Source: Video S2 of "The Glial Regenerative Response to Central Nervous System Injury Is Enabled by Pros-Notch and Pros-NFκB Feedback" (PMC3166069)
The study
The authors stab the ventral nerve cord (VNC, part of the central nervous system) of Drosophila larvae with a fine tungsten needle, keep the dissected cord in culture, and test how glial cells respond and which genes control the response.

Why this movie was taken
It is one of the time-lapse recordings of stabbed wild-type cords, used as a reference for other genotypes. The VNC was stabbed from the dorsal side, into the neuropile (the bundles of axons and their associated glia). Genotype: UASDsRed/+;G9/+;repoGAL4/+. G9 is a protein-trap line with GFP in all CNS axons; repoGAL4 drives DsRed in glia (all except midline glia, according to the methods). Longitudinal confocal view, anterior up. Three panels: left, merge (axons green, glia magenta); middle, axon GFP in greyscale; right, glial DsRed in greyscale. The printed clock gives hours after stabbing, 6 h to 20 h; the methods state 1 to 2 h between scans. No scale bar is visible.

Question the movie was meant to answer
How do the axon and glial signals in and around the injured region look over time, and how do the two relate in space?

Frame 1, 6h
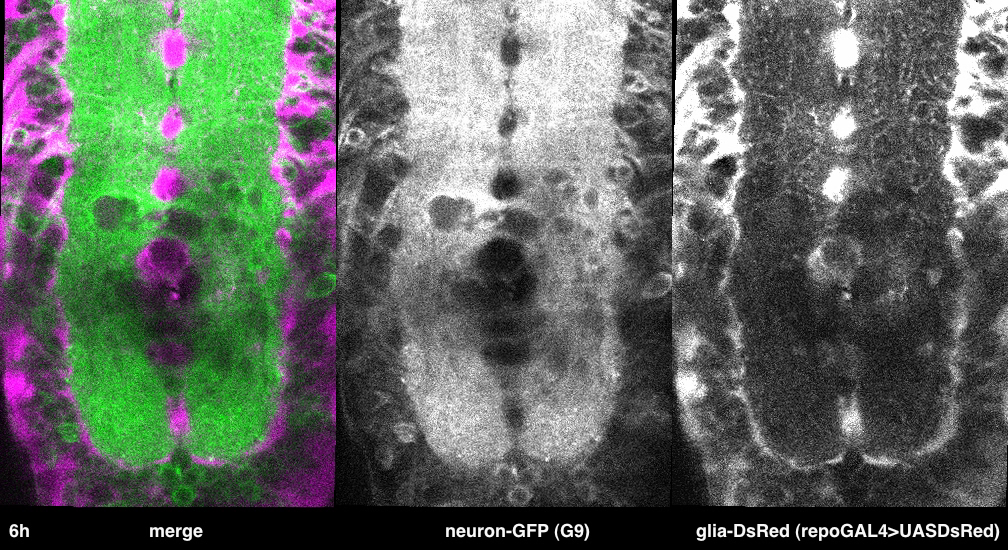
The larval nerve cord is organised around its neuropile, two longitudinal tracts of axons and synapses joined across the midline. Here G9 GFP fills both sides almost uniformly away from the wound. Neuronal cell bodies sit outside in the cortex, seen as dark or faintly GFP-rimmed profiles enmeshed in DsRed-positive glia. Other glia enclose the neuropile as a nearly continuous DsRed border, send fine processes among the axons, and form repeated clusters in GFP-free gaps along the midline. These are probably glia lining the dorsoventral channels that perforate the cord there; true midline glia lack repo [PMC10619882]. From other work, glia around the neuropile wrap axons and, after injury, clear debris [PMC5004445].

By 6 h the neuropile is already disrupted around the midline in the posterior half. Axon GFP is weak or absent in a central lesion, and rounded holes extend into the neuropile on both sides; these are probably vacuoles left by degenerating tissue. In a companion wild-type cord filmed from the moment of stabbing, the midline gap was there at once but most lateral vacuoles appeared over later hours. Axons just in front of the lesion, between the left vacuole and the midline, are unusually GFP-bright, perhaps swollen or bunched where they were cut.

The midline glial series is interrupted but not empty. A DsRed-edged round profile lies at the front of the lesion and a faint, paired one at its back, either displaced survivors of the series or glia already responding. Most lateral holes lack strong DsRed, so glia have not simply filled them.

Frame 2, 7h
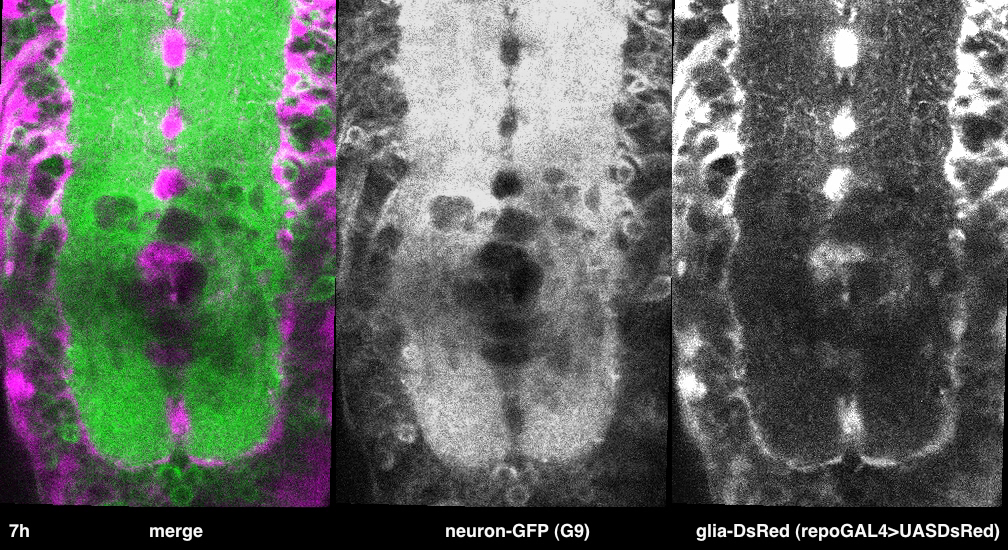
The lesion is still being remodelled. Vacuoles persist and some have enlarged or become clearer: the one in the left neuropile now looks more distinctly two-lobed, the midline space just anterior to the lesion is rounder, and several on the right have sharper edges. Fluid is probably collecting where axons and their processes have broken down, although a small focus shift could also sharpen these outlines.

At the lesion centre, the DsRed-edged round profile has become an irregular glial patch on its anterior-left side, beside a still GFP-poor, DsRed-poor void. Glial processes may have spread over or collapsed into that space, possibly while handling debris, but one plane cannot show engulfment. The faint DsRed pair at the back of the lesion, the neighbouring intact clusters and the outer glial border all hold their places, so there is no sign of mass glial entry.

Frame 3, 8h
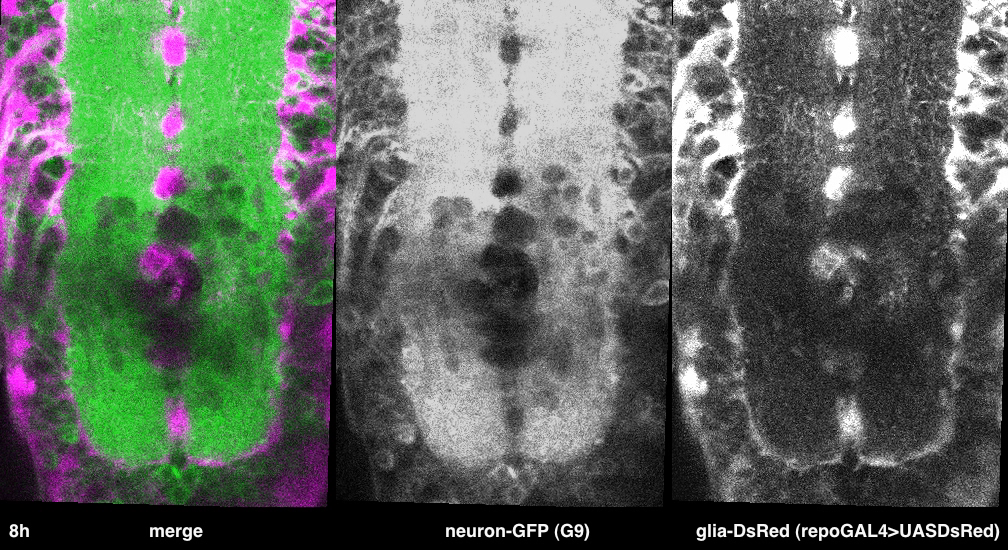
Glia at the lesion centre are still rearranging locally. The broad DsRed patch along the anterior-left of the void has separated into a rounder, brighter-edged profile and a thin strand arching over the anterior-right edge, while a small ring-like DsRed profile now stands out inside the void. The glia are probably rounding up or extending processes around damaged material. The rings would fit debris being enclosed, but a process cut in cross-section, or a swollen or dying glial cell, would look similar. Faint DsRed specks also persist in the patchy axon region just right of the void, so glial material there lies among damaged axons.

Axon GFP has not returned to the core, and most vacuoles keep their places. The two-lobed vacuole on the left is now less distinct, which weakens my earlier suggestion of progressive enlargement; focus may explain both changes. The neighbouring midline glial clusters and the outer border remain in place, so the visible glial change is confined to the lesion.

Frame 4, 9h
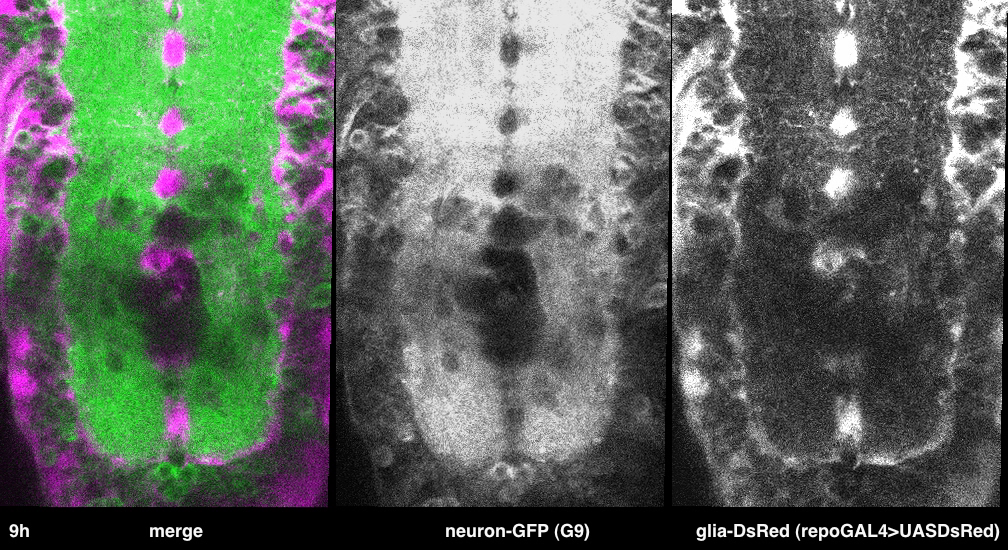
The axon-free core has become one continuous midline cavity: the thin GFP signal that separated the central void from the dim area behind it is now largely gone, and the cavity's right edge is sharper. Axon debris there has probably broken down or been cleared, with fluid taking its place. This is a merging of spaces rather than a spread of the wound, since the GFP-poor core is about as long and wide as at 6 h. The unusually GFP-bright axons beside the left vacuole have also faded, as if the cut or bunched axons there were breaking down. Just anterior, several separate vacuoles on the right have blurred into a broader GFP-poor patch. Cell outlines in the cortex and at the posterior tip also differ, so a small change of focal plane may contribute.

Glia have not filled the cavity. The round DsRed-rimmed profile and the strand arching from it persist at its anterior edge, making this glial material more stable than the small ring inside the void, which has faded to a trace. Faint DsRed now partly outlines the left vacuoles, and specks lie near those on the right, hinting at glial processes bordering damaged neuropile. The intact midline clusters stay put.

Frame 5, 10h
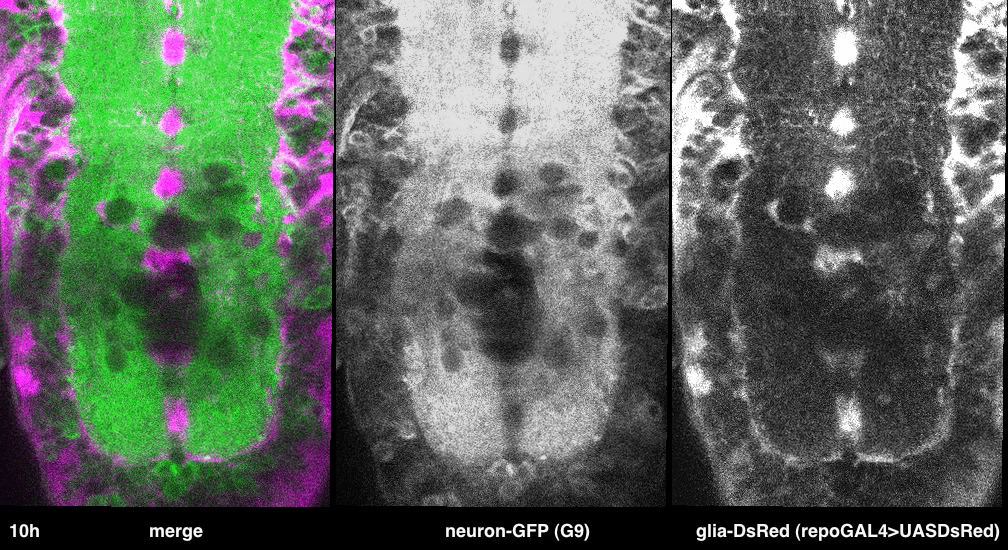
Glia now visibly border one vacuole: the left neuropile space beside the midline has become a sharply round hole with a DsRed crescent along its lateral edge and a fainter rim running medially. This strengthens the hint of glial contact at 9 h. A glial process may be wrapping the space, or expanding fluid may be pressing against a process already there.

Vacuolation extends through the damaged neuropile on both sides, with a posterior-left space now larger and elongated and others clearer on the right. The blurred right-hand patch has resolved into separate holes again, so my suggestion that they were joining was probably wrong; focus likely contributes to the sharper outlines too.

At the core, the rounded glial profile and its strand have condensed into a short DsRed bridge between the anterior midline space and the main cavity. Faint DsRed also lines the cavity's posterior end. Glia thus lie at its edges, while the interior remains largely empty of both labels.

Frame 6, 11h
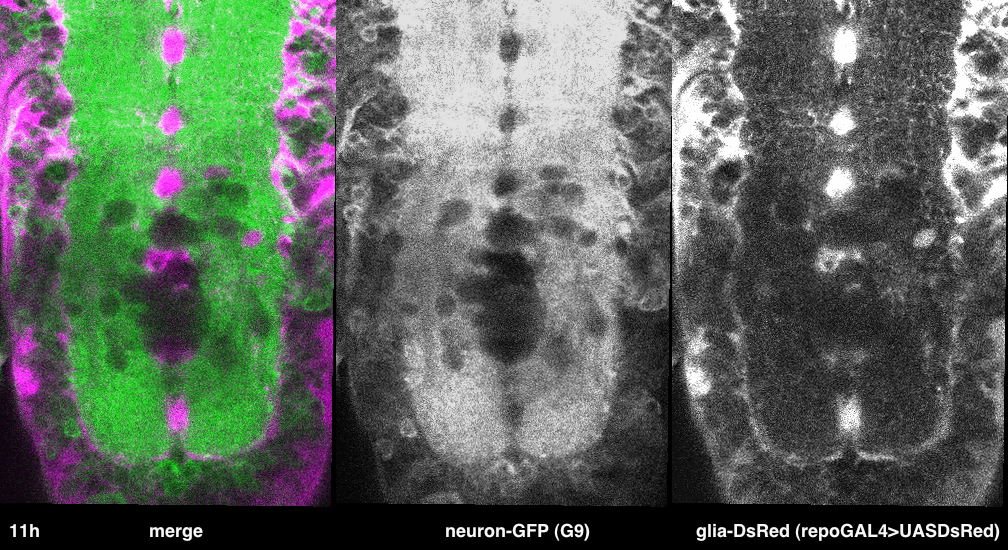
At least one apparent hole in the right neuropile now proves to contain glial material. The small, GFP-poor profile nearest the lateral border, only faintly DsRed-positive at 10 h, has become a bright, compact DsRed body with no return of axon GFP. A fainter DsRed patch likewise occupies the most anterior hole on that side. A glial cell body or swollen process may have moved in or rounded up there, though one already present could simply have come into focus. My reading of the holes as mainly fluid-filled was therefore too broad.

The DsRed crescent around the left vacuole has almost vanished and its outline is less round, so that glial contact was brief or has left this plane. At the core, the left end of the glial bridge has opened into a small ring, again compatible with enclosed debris but not proof of it. The main cavity remains free of axons, with glia at its ends and only specks inside.

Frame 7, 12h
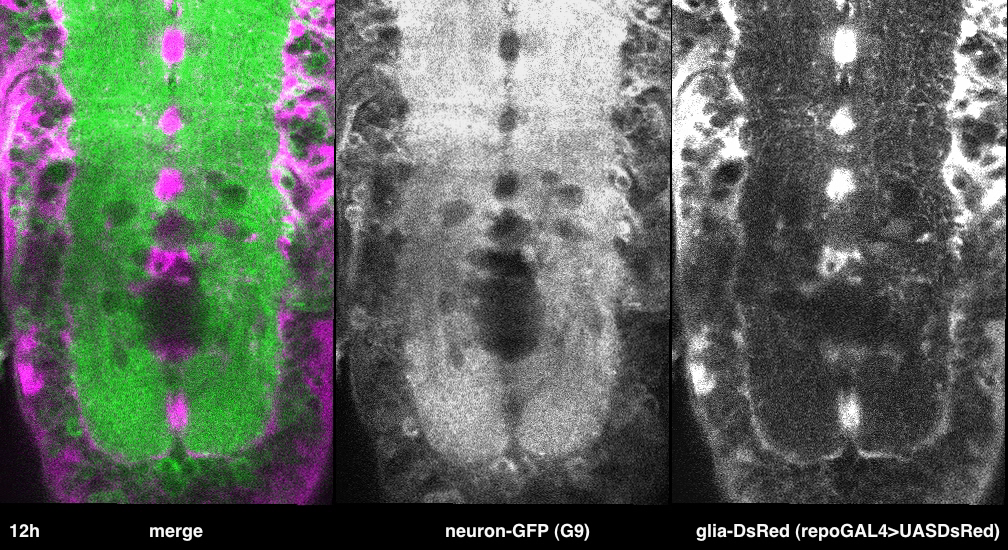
The cavity has begun to close and the neuropile around it looks less vacuolated. Across its middle the axon-poor core is now about a quarter narrower than at 9 h, mostly because its left-hand extension has been replaced by GFP-positive neuropile, while the right edge has hardly moved. The right lateral hole and the diffuse GFP-poor patch posterior to it have largely given way to axon GFP with faint DsRed flecks, and the left posterior holes are smaller or fainter. Spaces are probably shrinking as fluid is lost and neighbouring tissue closes in; this need not mean axon regrowth, and a focus shift could hide small holes.

Glial material is more evident around the midline spaces. The bridge is thicker, with its ring still present and a DsRed arch now framing a second dark profile beside it. Weak DsRed fills the midline space just anterior, and the signal at the cavity's posterior end continues to brighten. Glial processes are probably spreading along these edges, but most of the cavity still lacks both labels.

The compact right-hand glial body has shrunk to a sliver while the hole medial to it gained faint DsRed, so the 11 h body was not a stable filling; it may have moved, extended or left this plane.

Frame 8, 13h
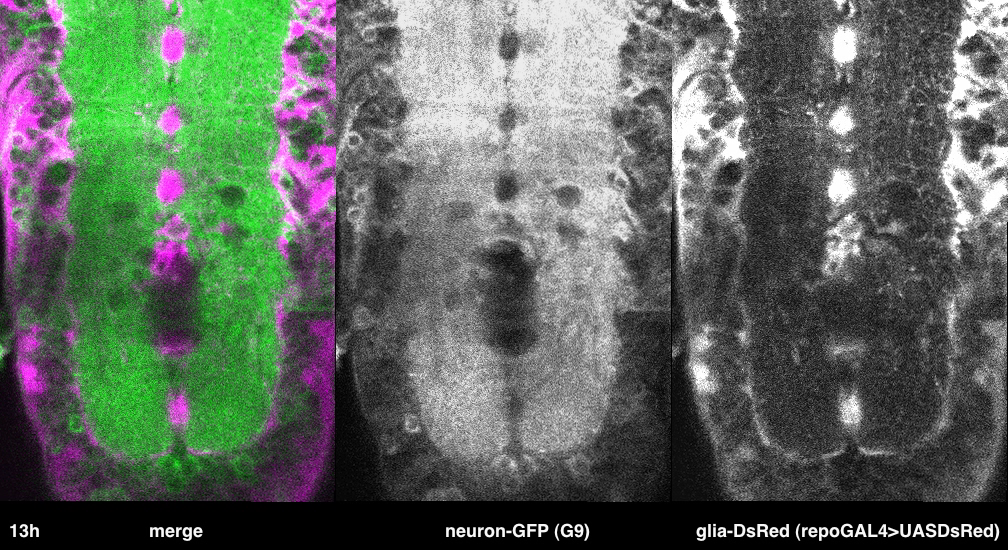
Glia now occupy the front of the lesion more extensively. The midline space just anterior to the bridge, only weakly DsRed-positive at 12 h, has shrunk to a small profile with a bright DsRed outline, and axon GFP reaches closer around it. With the bridge, it forms a nearly continuous glial chain from the intact midline cluster to the cavity's anterior-left edge. Glial processes are probably spreading over this space as it collapses, though glia shifting into the plane could contribute.

The main cavity is narrower, with GFP-positive neuropile closer along its sides, and its posterior DsRed has condensed into a compact band. This fits tissue closing in, but does not show axon regrowth. The cavity interior still lacks axons and most glial signal.

Vacuoles continue to fade on the left, supporting the shrinkage suggested at 12 h, but the anterior right hole persists. A DsRed streak now lies between the midline and the right-hand holes, probably a glial process among damaged axons.

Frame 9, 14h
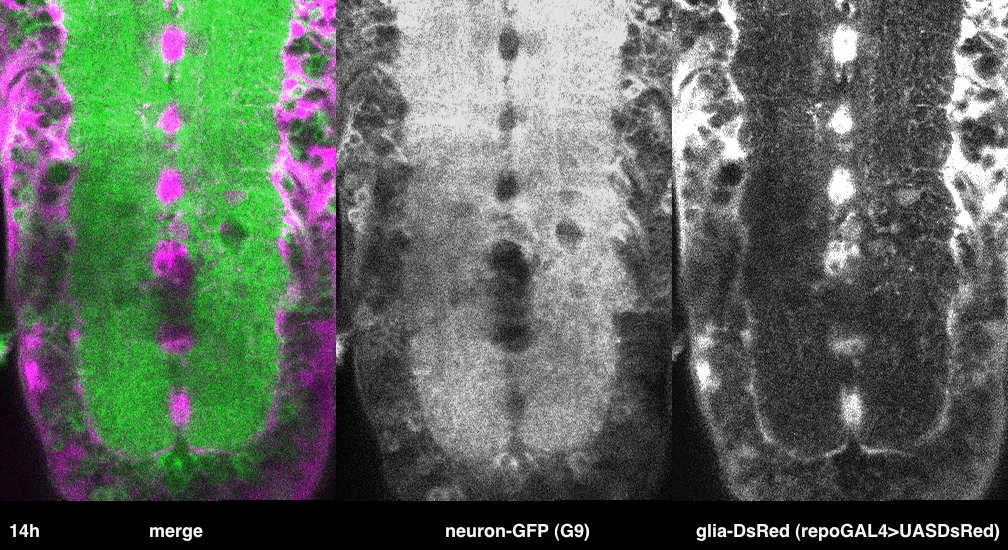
The cavity is still narrowing, with glia gathered at its two ends. Axon GFP lies closer along its middle, where the signal is also less dark, leaving the clearest GFP-poor pockets at the front and back. The anterior glial patch is now a compact cap over the front pocket, and the posterior DsRed band has thickened into a rounded body. Glia are probably rounding up or extending there while neuropile closes in from the sides; the interior is still not filled with glia, and regrowth is not shown.

The right-hand holes behave differently from one another. The anterior one, dark at 13 h, has shrunk to a small, faintly DsRed-positive patch, whereas the one behind it has become a larger, rounder hole with DsRed at its medial edge. Vacuole closure is therefore not uniform, although focus could contribute.

The bright glial outline just anterior to the bridge has softened into diffuse DsRed, and the right-hand streak has broken up, so these were transient arrangements.

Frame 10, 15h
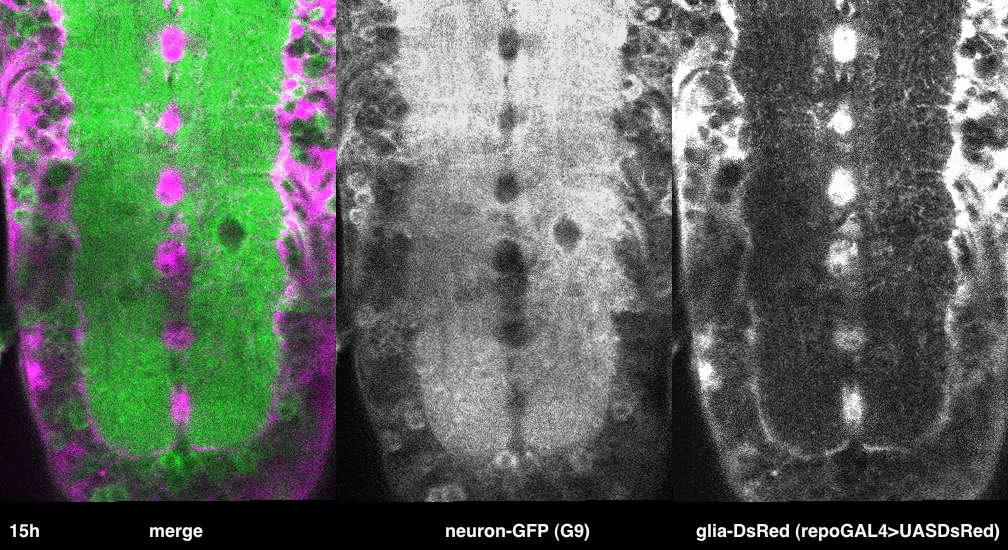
Glia now occupy much of what remains of the cavity, rather than only capping its ends. At the back, the DsRed band has become a rounder, more evenly labelled body that covers most of the rear GFP-poor pocket. At the front, the glial cap spreads across more of its pocket, and a weak DsRed haze extends between the two. The middle of the cavity is also narrower and less dark in axon GFP. Glial cell bodies or processes are probably spreading into the space while neuropile closes in from the sides, although glia moving into this plane would look similar. Axon regrowth is still not shown.

On the right, the small anterior DsRed patch has gone and axon GFP occupies its place, so that hole has closed or left the plane. The hole behind it persists with a sharp edge but has lost most of the DsRed at its medial side. Glial contact there was therefore transient, and this vacuole is not closing with the others.

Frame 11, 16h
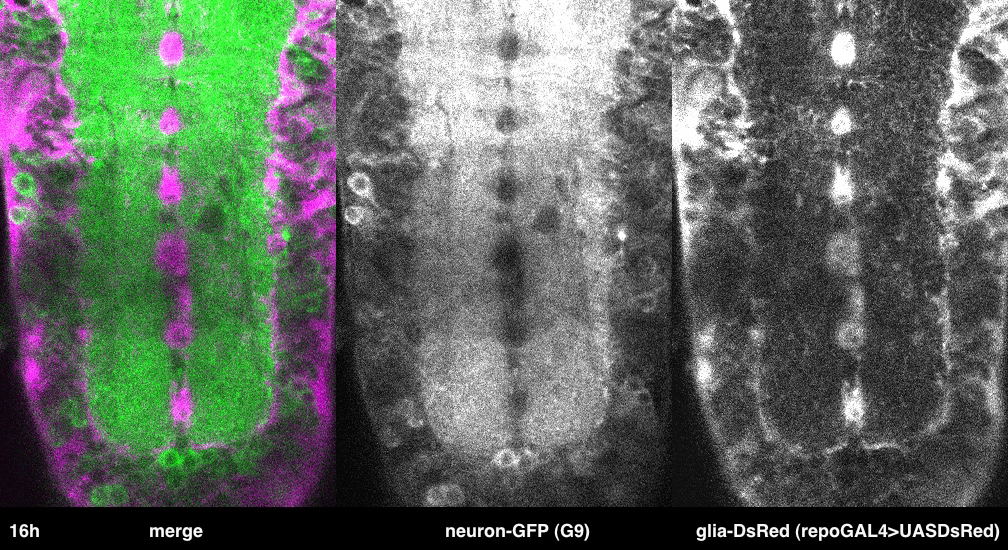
Glia now form an almost continuous column along the axon-poor midline core. From the rear body, which is larger and further forward, a distinct DsRed strand reaches ahead where there was only weak haze at 15 h, leaving a short gap behind the front body. The front cap has become a rounder, evenly DsRed-positive body that fills its pocket, but its brightest signal has dropped by about a third. Glia have probably extended processes along the lesion, which could help bridge or support the damaged tissue. The cortex looks very different, however, so this is another focal plane, and the strand and the new shape of the front body may belong to glia already there.

Axons have not followed, but neither has the closure reversed. The strip between the two pockets keeps about the same GFP, relative to the neuropile beside it, and the same narrow width as at 15 h. Neuropile to the right of the lesion is dimmer within a partly straight-edged patch, which looks more like bleaching or the new plane than fresh axon loss.

The diffuse DsRed just anterior to the front body has given way to a small space poor in both labels. A right-hand hole is still present, but it is paler and lies closer to the midline and further forward than the one at 12-15 h, so it may be a different vacuole, or another level of the same one.

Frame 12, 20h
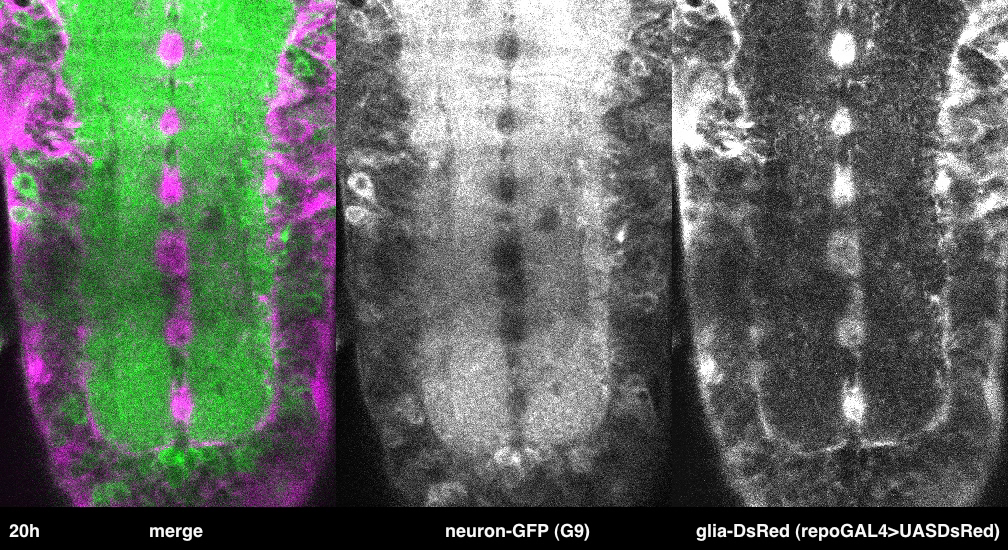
The lesion has largely settled. Over four hours, the longest gap so far, the front and rear glial bodies have kept their positions and approximate sizes, so this arrangement is more stable than the earlier rings and crescents. The strand between them persists but is slightly weaker, and the gap behind the front body remains. With cortical outlines nearly identical to those at 16 h, focus is unlikely to be hiding a large change.

The two bodies roughly continue the spacing of the intact midline clusters, although the gap between them is about a quarter wider and their DsRed is dimmer. The axon label agrees: GFP dips at the two bodies about as deeply as at intact clusters, places where glia rather than axons normally occupy the midline. Glia may therefore have restored part of the interrupted series; displaced or swollen original clusters returning to this plane could look the same, so my reading of glia spreading into a cavity is less certain.

Axon recovery is incomplete. Between the two bodies GFP is still only about 60% of that in the neuropile alongside, against about 80% between intact clusters. The right-hand hole is slightly smaller but just as dark against its surroundings, so closure there is at most slow. Overall, the damaged neuropile has become more compact, with glia along a narrow axon-poor midline, but axon regrowth is not shown.

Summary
The larval nerve cord's neuropile is built from axon tracts, supported by repo-positive glia that form an outer border, processes among the axons and repeated midline clusters. By 6 h after the stab, axon GFP was low in a central lesion, rounded holes lay on both sides, and the midline series was interrupted, with a DsRed-edged profile at the front of the lesion and a faint pair at the back. By 9 h the lesion had merged into one cavity of about the same size, probably through debris breakdown or clearance. From 7 to 13 h, glial DsRed changed locally, as rings, crescents and a bridge at the front edge, and as brief contacts with the lateral holes. The cavity narrowed slightly by 10-11 h and clearly from 12 h; across its middle it lost about 60% of its width by 15 h and then held steady, while most holes faded. By 14 h glia capped both ends, and at 15-16 h they occupied more of the core. At 20 h two dim glial bodies joined by a weak strand occupied the midline. The wound had contracted, but the core remained partly axon-poor. This late phase fits the expansion-then-shrinkage sequence known for such lesions [PMC6419527].

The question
Axon GFP is lost from a central cavity and scattered holes; the gap is largest at 6-9 h and shrinks to a narrow midline strip by 15-20 h. Glial DsRed is present from the start at its two ends, bright in front and faint behind; the rear signal brightens about twofold by 20 h, and glia then occupy much of the remaining strip (15-20 h). The two signals are thus largely complementary at the midline, although many holes lacked both, especially early. The movie answers the description clearly, but the mechanism only partly: one plane, a marked focal change between 15 and 16 h and no pre-stab frame leave glial movement, engulfment and enlargement unresolved. Most of the narrowing came before that focal change, so it is not explained by it; axon regrowth is not shown.

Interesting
First, the late rear glial body can be followed hour by hour to the faint DsRed pair already present at 6 h, and the two late bodies roughly continue the spacing of the intact clusters. Original glia may have survived and recovered, rather than newcomers filling a wound. Confidence is moderate for the rear body, lower for the front one, whose form changes with the plane; photoconvert or clonally label single glia before stabbing.

Second, contraction is concentrated in the lesion. The distance between the front and rear glia fell by roughly a quarter, and the intact clusters flanking the wound drew closer by about 7%, nearly all of it between 9 and 15 h, while the more anterior clusters kept their spacing. Local tissue contraction or collapse could help close the cavity. Confidence is moderate, since tilt could contribute; measure three-dimensional distances in stabbed and unstabbed cords, with and without blocking glial actomyosin.

Third, lateral holes had different fates: several faded by 12-15 h, but one on the right became rounder at 14-15 h despite brief glial contact. A hole seen nearby at 16-20 h lay closer to the midline, so it may not be the same one. In other work on this injury, activated glia engulf and dissolve vacuoles [PMC5004445]; here contact alone may not have ensured closure. Confidence is low; track whole hole volumes in z-stacks with membrane, debris and fluid markers.

